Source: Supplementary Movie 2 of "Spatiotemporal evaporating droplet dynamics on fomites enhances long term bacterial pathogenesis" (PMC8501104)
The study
The authors let 0.5 µl droplets carrying Salmonella Typhimurium dry on glass, in saline, pure water, dextrose or mucin, and study the flow inside the droplets, where the bacteria end up, and what happens to the bacteria afterwards. They compare wild-type, fliC-deleted (flagellin mutant) and fixed dead bacteria.

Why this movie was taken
It is the live view of the droplet edge in 5 wt% dextrose, a medium the authors class as nutrient-rich. Bacteria are red (red fluorescent protein in the live strains); the description does not say which strain is shown. Single panel, Leica SP8 microscope, 63x, on a glass coverslip at 25–28 °C and 44–48% relative humidity. Such recordings were made until the drop had dried; drying takes about 3–7 min across the media. No clock is printed and the frame interval is not given. Scale bar 20.4 µm. Text printed along the bottom is the authors' own interpretation and changes during the movie.

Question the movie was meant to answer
How do bacteria move and become arranged near the edge of a dextrose droplet as it dries?

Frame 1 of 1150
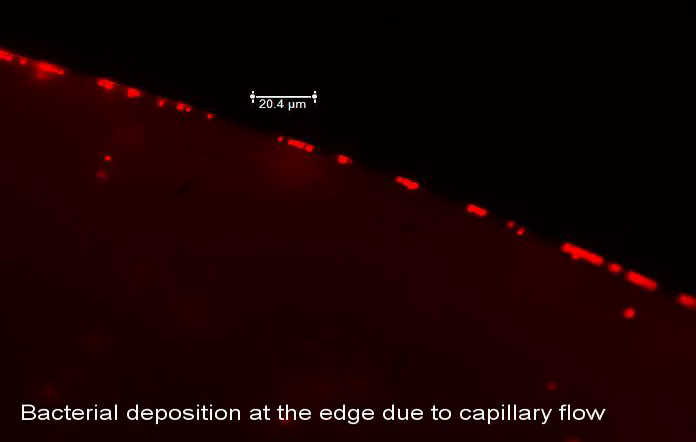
Salmonella Typhimurium cells, rods about 2 µm long and marked by red fluorescent protein, are suspended in a dextrose droplet drying on glass, and they have already begun to settle along its rim. In drying drops generally, a pinned contact line loses water fastest at the edge, so liquid flows outward to replace it and carries suspended particles with it, as in a coffee ring. Live Salmonella can also swim with flagella, but the strain here is not stated, so swimming cannot be assumed. Dextrose does not evaporate; as water leaves, it should concentrate, raising viscosity and osmotic stress on the cells. The movie asks how transport, crowding and the sugar together set where the bacteria end up.

At this moment the rim carries a broken, mostly single-file row of bacteria, with many bare gaps. The blocks along the contact line run up to about 15 µm, far longer than one Salmonella, so they are probably several cells packed together; the rim is slightly out of focus, so it does not show which way single rods lie. Only a few sharp cells sit just inside, while the faint interior glow probably comes from bacteria above or below focus. Deposition is therefore under way but sparse. The caption credits capillary flow; one frame shows the arrangement, not the motion that produced it.

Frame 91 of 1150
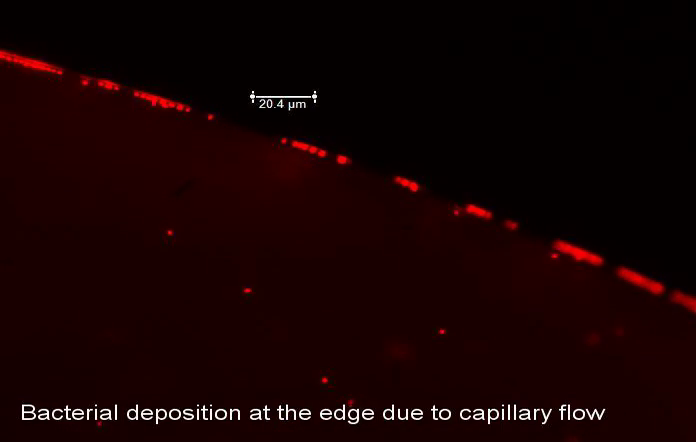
Bacteria keep arriving at a rim that does not retreat, so the broken row is lengthening into chains. A small group of cells just inside the left part of the rim draws closer over successive frames, and at the end that zone is clear while the row beside it has gained cells. On the right, an isolated rod reaches the edge and gaps between deposits shrink. This supports the earlier reading that long segments are several cells packed together, mostly one cell deep. Deposited cells in the middle of the rim barely shift, as expected for a pinned contact line holding trapped rods.

The approach is mainly toward the edge, fitting outward capillary flow, whereas a few sharp cells deeper inside hardly advance late in the interval. In a pinned drop the flow usually quickens toward the rim, which could explain this, though depth or attachment to the glass could too. Swimming is neither needed nor excluded. Wide bare gaps remain, probably because few cells have been delivered so far.

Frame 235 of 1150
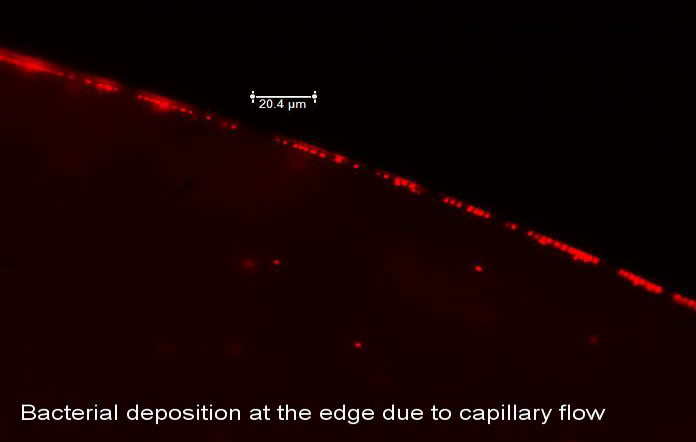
Delivery to the pinned rim continues cell by cell, so the chains lengthen mainly at their ends. Near the middle of the rim, one cell just inside the edge docks, a neighbour probably slides several micrometres along the contact line to join it, and a third extends the chain later. On the right, two suspended cells approach together. The leader covers about twice as much distance per interval late in its run as early on, then vanishes from the interior as the nearest long chain gains a cell.

This strengthens the case for flow that quickens toward the edge, although the follower does not accelerate steadily, perhaps because it travels at another depth. Cells farther in drift outward slowly, and one blurred cell about 24 µm inside stays put, probably stuck to the glass. Sharper focus resolves the right-hand blocks into beads about 2 µm apart, confirming chains of many cells, but the beads look round, so how each rod lies remains unclear. The row remains mostly one cell deep.

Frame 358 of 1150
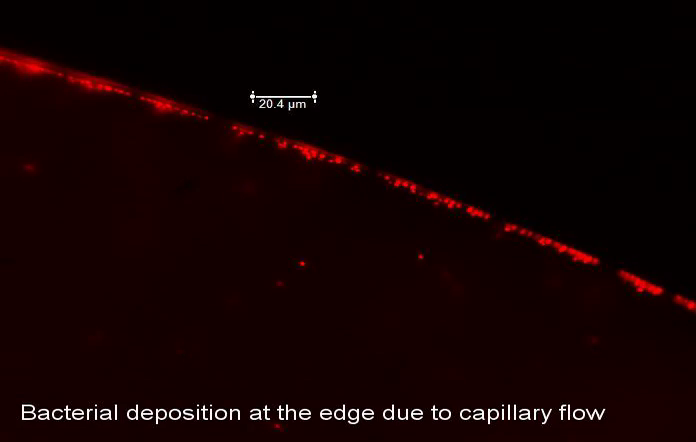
The rim is beginning to thicken as well as lengthen, because some incoming Salmonella now come to rest behind cells already there. Two suspended cells travel toward the middle of the rim in tandem, closing from about 9 to 6 µm apart, and both vanish from the interior as a small inward bulge forms on the chain ahead. Similar bulges appear farther right, so my one-cell-deep description no longer holds everywhere. The trapped cells probably form a wedge-shaped obstacle, since the liquid layer is thinnest at the contact line.

The leading cell quickens from about 2 to 4 µm per ten frames as it nears the rim, the follower speeds up even more, and a cell farther in also gains speed. Steady, shared paths fit passive carriage in quickening outward flow, although swimming remains possible. Other arrivals close a gap in the chains, yet the bare gap near the right end persists, so cells seem to stop where the flow delivers them rather than spreading evenly. The blurred, probably attached cell stays put.

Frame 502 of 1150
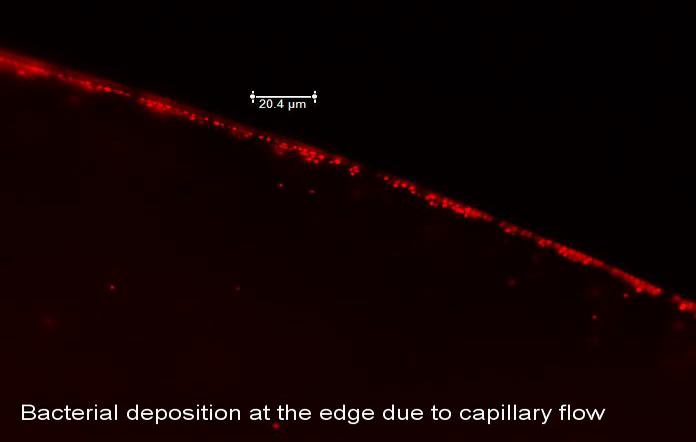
The rim is consolidating: newly delivered Salmonella bridge gaps between chains as well as adding behind them. The bare stretch left of centre fills with single cells late in the interval, and the gap near the right end, which I had called persistent, has closed. That makes it more likely that gaps were places flow had not yet supplied. One suspended cell advances about 10 µm per interval and apparently docks on a small cluster beside the central gap, which stays open.

Not every cell quickens. A pair comes into focus, spreads from about 7 to 10 µm apart, and approaches at steps shrinking from roughly 7 to 5 µm; a cell farther right slows too. This weakens my simple account of acceleration toward the edge. These cells may have settled close to the glass, where flow is slower, while rising sugar viscosity or a local change in flow could also contribute. Another cell drifts in, then stops short of the rim, possibly attached. Swimming remains unresolved.

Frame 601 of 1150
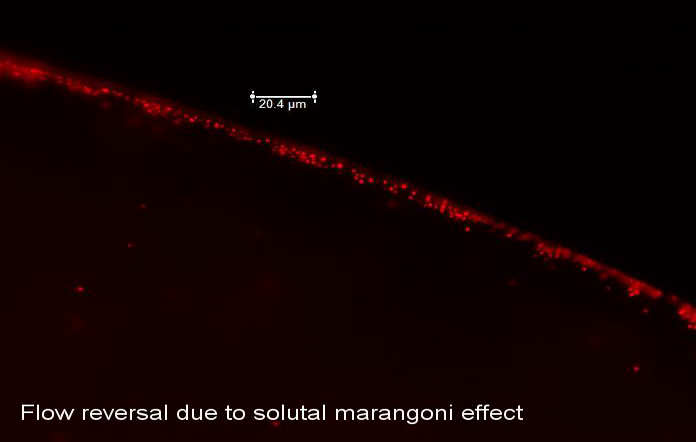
Outward delivery to the rim is weakening, and the deposit is starting to back away from the contact line. Early on, the middle pair still reaches the rim and the central gap largely fills. Then arrivals stall: one cell on the right advances about 6 µm, then about 3 µm, then almost nothing, remaining several micrometres short of the chains. Later, some cells at the inner margin ease inward by 1-2 µm, and the row as a whole, its outer edge included, shifts by under 1 µm. A cell that halted about 17 µm inside earlier stays exactly in place, so this is motion over the glass rather than drift of the field.

The caption now credits solutal Marangoni flow. Dextrose concentrating at the rim slightly raises surface tension, which would draw surface liquid outward and return it inward along the glass, a loop reported in concentrated sucrose drops (PMC6289994). That is a candidate for the slowing noted earlier, though rising viscosity could also contribute. Reversal is not general: deeper cells still drift edgeward, including a newly focused one on the right, while one on the left stops abruptly about 35 µm inside, probably caught on the glass.

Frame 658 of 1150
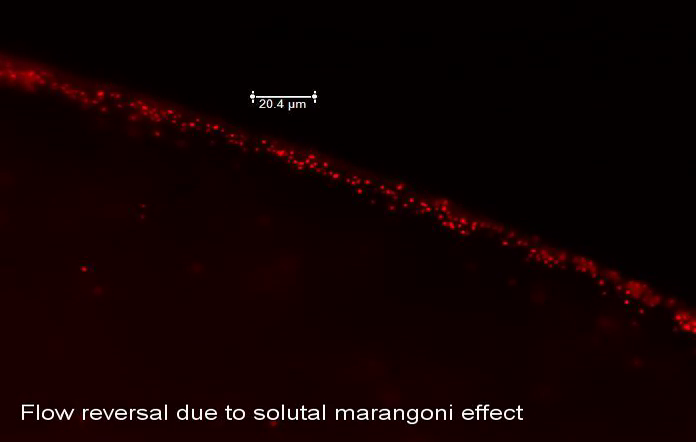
The Salmonella deposit is now coming off the contact line, so crowding at the rim has not fixed the cells there. The whole row moves inward: its densest part shifts by about 1.5-2 µm, and even its outer margin by about 1 µm. One cell just inside the right-hand chains first edges 1-2 µm toward the rim, pauses, then retreats about as far, and the band along much of the rim spreads into scattered single cells. Three cells that had stopped 17-35 µm inside stay fixed, so the field is not drifting; those cells probably stick to the glass, whereas most rim cells do not. The retreat fits Marangoni return flow along the glass. Sugar can also free a pinned edge (PMC6289994), and the liquid edge is unlabelled, so a receding edge could contribute.

The right-hand cell that had been approaching advances about 3 µm to within 24 µm of the rim, then turns back by 1-2 µm. On the left, two cells roughly 35-65 µm inside still travel 7-10 µm outward. Outward supply and inward return probably meet between them, although depth could also matter. Coherent regional drift favours passive transport, without excluding swimming.

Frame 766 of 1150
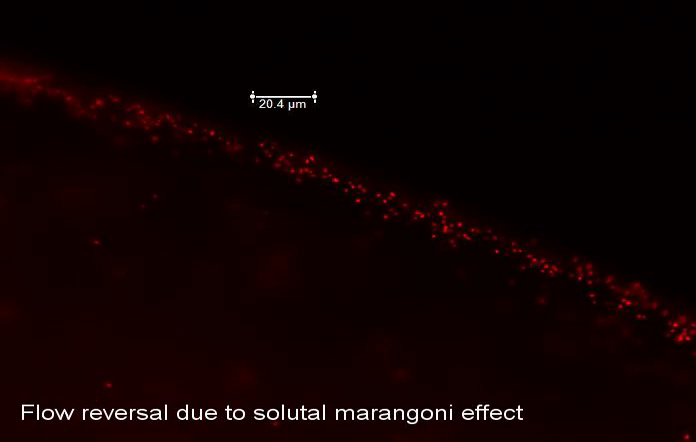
The inward return has now carried most of the deposit well off the original contact line, though it slows as it goes. Early in the interval rim-band cells retreat about twice as far as later on. The shift grows with distance from the edge: about 1 µm for the outermost cells, 2-3 µm for the middle of the band, and about 5 µm for one cell at its inner margin. The band's densest line moves from about 3-5 to about 7 µm inside the starting line. A few cells in the outer band near mid-rim barely move while neighbours leave, probably because they adhere to the glass. Chains open into scattered cells, and bare glass shows again near the left-centre of the rim.

Outward supply persists deeper inside on the left but slows before reaching the rim. A cell about 60 µm inside gains 9-10 µm and another, at 38 µm, gains about 7 µm, both mostly early; its partner at about 35 µm does not move at all, held on the glass. This supports a meeting zone between capillary supply and inward return that is itself moving inward. Thickening sugar probably slows both flows, and the outward-moving cells followed here stop short of the rim.

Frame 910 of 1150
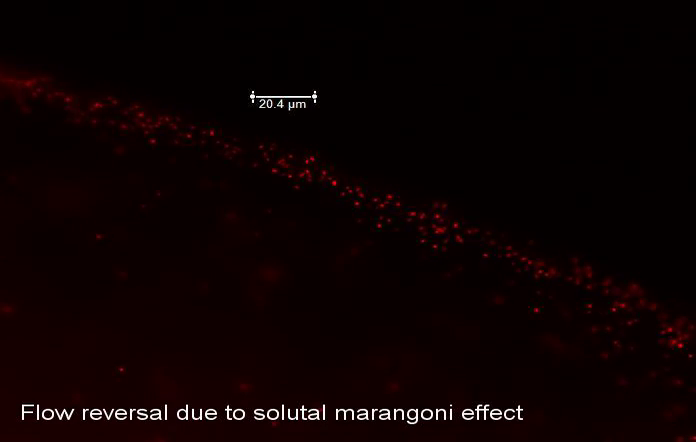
The inward return is spreading deeper as outward supply fades, so the Salmonella are left in a looser, broader rim band. Cells in the outer band creep inward by under 1 µm, those 6-14 µm from the starting line by 1-2 µm, and those at the inner margin by about 3 µm. On the right, a faint cell just inside the band retreats 3-4 µm, mostly in the first half, then sharpens and nearly stops. Several more cells resolve from haze behind the right-hand deposit; some have probably moved inward or down toward the glass, but a focus change could reveal them too.

In the middle of the droplet edge, a blurred cell about 60 µm inside already drifts 4 µm inward. On the left, supply still comes outward but dies away: a cell about 90 µm from the rim advances 6 µm, over half of it early, then almost halts; one at 50 µm gains about 2 µm, and one at 30 µm gains 1 µm early, then stops. The turning point between the two motions therefore seems to lie at different depths along the rim. Slowing in both directions fits thickening dextrose, although weaker driving gradients could contribute.

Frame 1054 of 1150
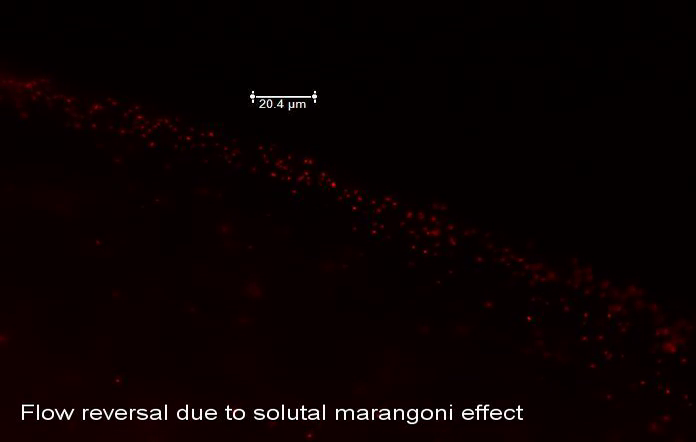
The inward return now reaches far into the droplet, so the remaining outward supply has reversed rather than simply died away. The cell almost 90 µm inside, which had nearly halted, creeps about 4 µm away from the rim at a fairly steady pace. The cell near 50 µm retreats about 2 µm, and a blurred one between them about 7 µm, perhaps because it rides at another depth. The zone where supply and return met has probably moved inward as the return outlasted capillary supply.

The retreat is graded: near the right-hand deposit, a sharp cell backs off about 3 µm and cells farther in by 4-6 µm, loosening the band, while the outermost cells move by about half a micrometre. The cell attached to the glass about 35 µm inside on the left does not shift, which excludes stage drift. A thin, sugar-rich film near the edge probably holds the outer cells almost still. Such slow, shared drift suggests carriage in viscous liquid rather than swimming. Fluorescence fades overall, but bleaching or defocus could cause that, so it does not show cell death.

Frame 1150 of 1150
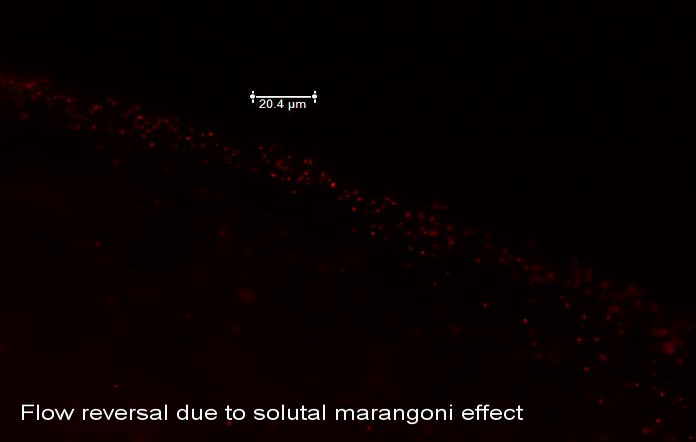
The inward return still carries Salmonella at the end of the movie, but more slowly, so the drop is not yet fully dry and the rim band is settling into a loose arrangement. The sharp cell behind the right-hand deposit backs off less than 2 µm, while cells farther in on that side move about 2-3 µm. The blurred interior cell gains about 3 µm and the one almost 90 µm inside about 2 µm. Allowing for the shorter interval, these tracked cells move more slowly than before, as expected if concentrating dextrose thickens the liquid.

The outermost deposit stays fixed and retreat grows away from it, probably because the liquid is thinnest and most viscous there. Dextrose therefore appears to leave a rim band that capillary flow built and return flow partly opened, widest and sparsest on the right. Passive carriage explains these slow, shared tracks, but only comparison with dead or fliC-deleted cells could exclude a role for flagella. Fluorescence dims further, which says nothing about survival here.

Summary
The droplet's flows, set by evaporation and dextrose, decide where the Salmonella rest. The movie has no clock, so times are frame numbers. At frame 1 a sparse, mostly single-file row marks the rim. To about frame 500, cells arrive from inside, lengthening chains, filling gaps and, by frame 358, stacking behind earlier arrivals. This fits evaporation-driven outward flow toward a pinned edge. Around frame 601 delivery falters and the row begins to leave the contact line. Most of its retreat falls between about frames 600 and 720, while deeper cells on the left still move outward. By 910 the band is loose, and by 1054 even cells almost 90 µm inside drift inward. At 1150 the rim band has nearly stopped and deeper cells still creep, in a drop not yet fully dry. The band's densest line ends 7-10 µm inside where the row first formed; the band is roughly 10 µm wide mid-rim and over 20 µm on the right. Cells stuck to the glass do not move meanwhile, so this is not stage drift.

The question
Partly answered. Near the edge, Salmonella first move outward and collect in chains (frames 1-502), then reverse and spread into a loose band of separated cells (601-1150). The order and the final arrangement are clear. The cause is less so. Solutal Marangoni return, inward along the glass, fits the reversal and has been seen in sucrose drops, but sugar can also free the contact line (PMC6289994); the movie measures neither sugar, surface tension, liquid edge nor flow at different heights. In the authors' mucin movie the rim cells stay in place, so retreat is not a general feature of these droplet edges. Steady, shared tracks favour passive carriage, and in the authors' saline movie a dead cell also reaches the rim, but here the strain is unstated and has no dead-cell or fliC-deleted comparison. The fully dried pattern is not shown.

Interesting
First, crowded rim cells separate singly (frames 601-910), yet a few cells that stopped on the glass 17-35 µm inside stayed fixed while the rim band retreated. Adhesion probably differs between cells or places, perhaps because rim cells rest against each other or the liquid surface. I am confident of the contrast, not the cause. Compare fimbrial mutants, fixed cells and beads, and vary contact time.

Second, the retreat is graded: cells near the contact line move least, and deeper ones reverse later. Return flow in a wedge that is thinnest and most viscous at its tip would do this; a freed contact line could add to it. Confidence in the gradient is high, in the mechanism moderate. Label the liquid with a dye to follow its edge, and track beads at several heights.

Third, no tracked cell shows obvious run-and-tumble movement; paths to the rim are nearly straight. The strain may be non-motile or dead, or viscosity and osmotic stress may stall flagella; short runs could be missed. Confidence is moderate to low. Track wild-type, fliC-deleted and fixed cells at high frame rate, with tracer beads, as dextrose concentration rises.

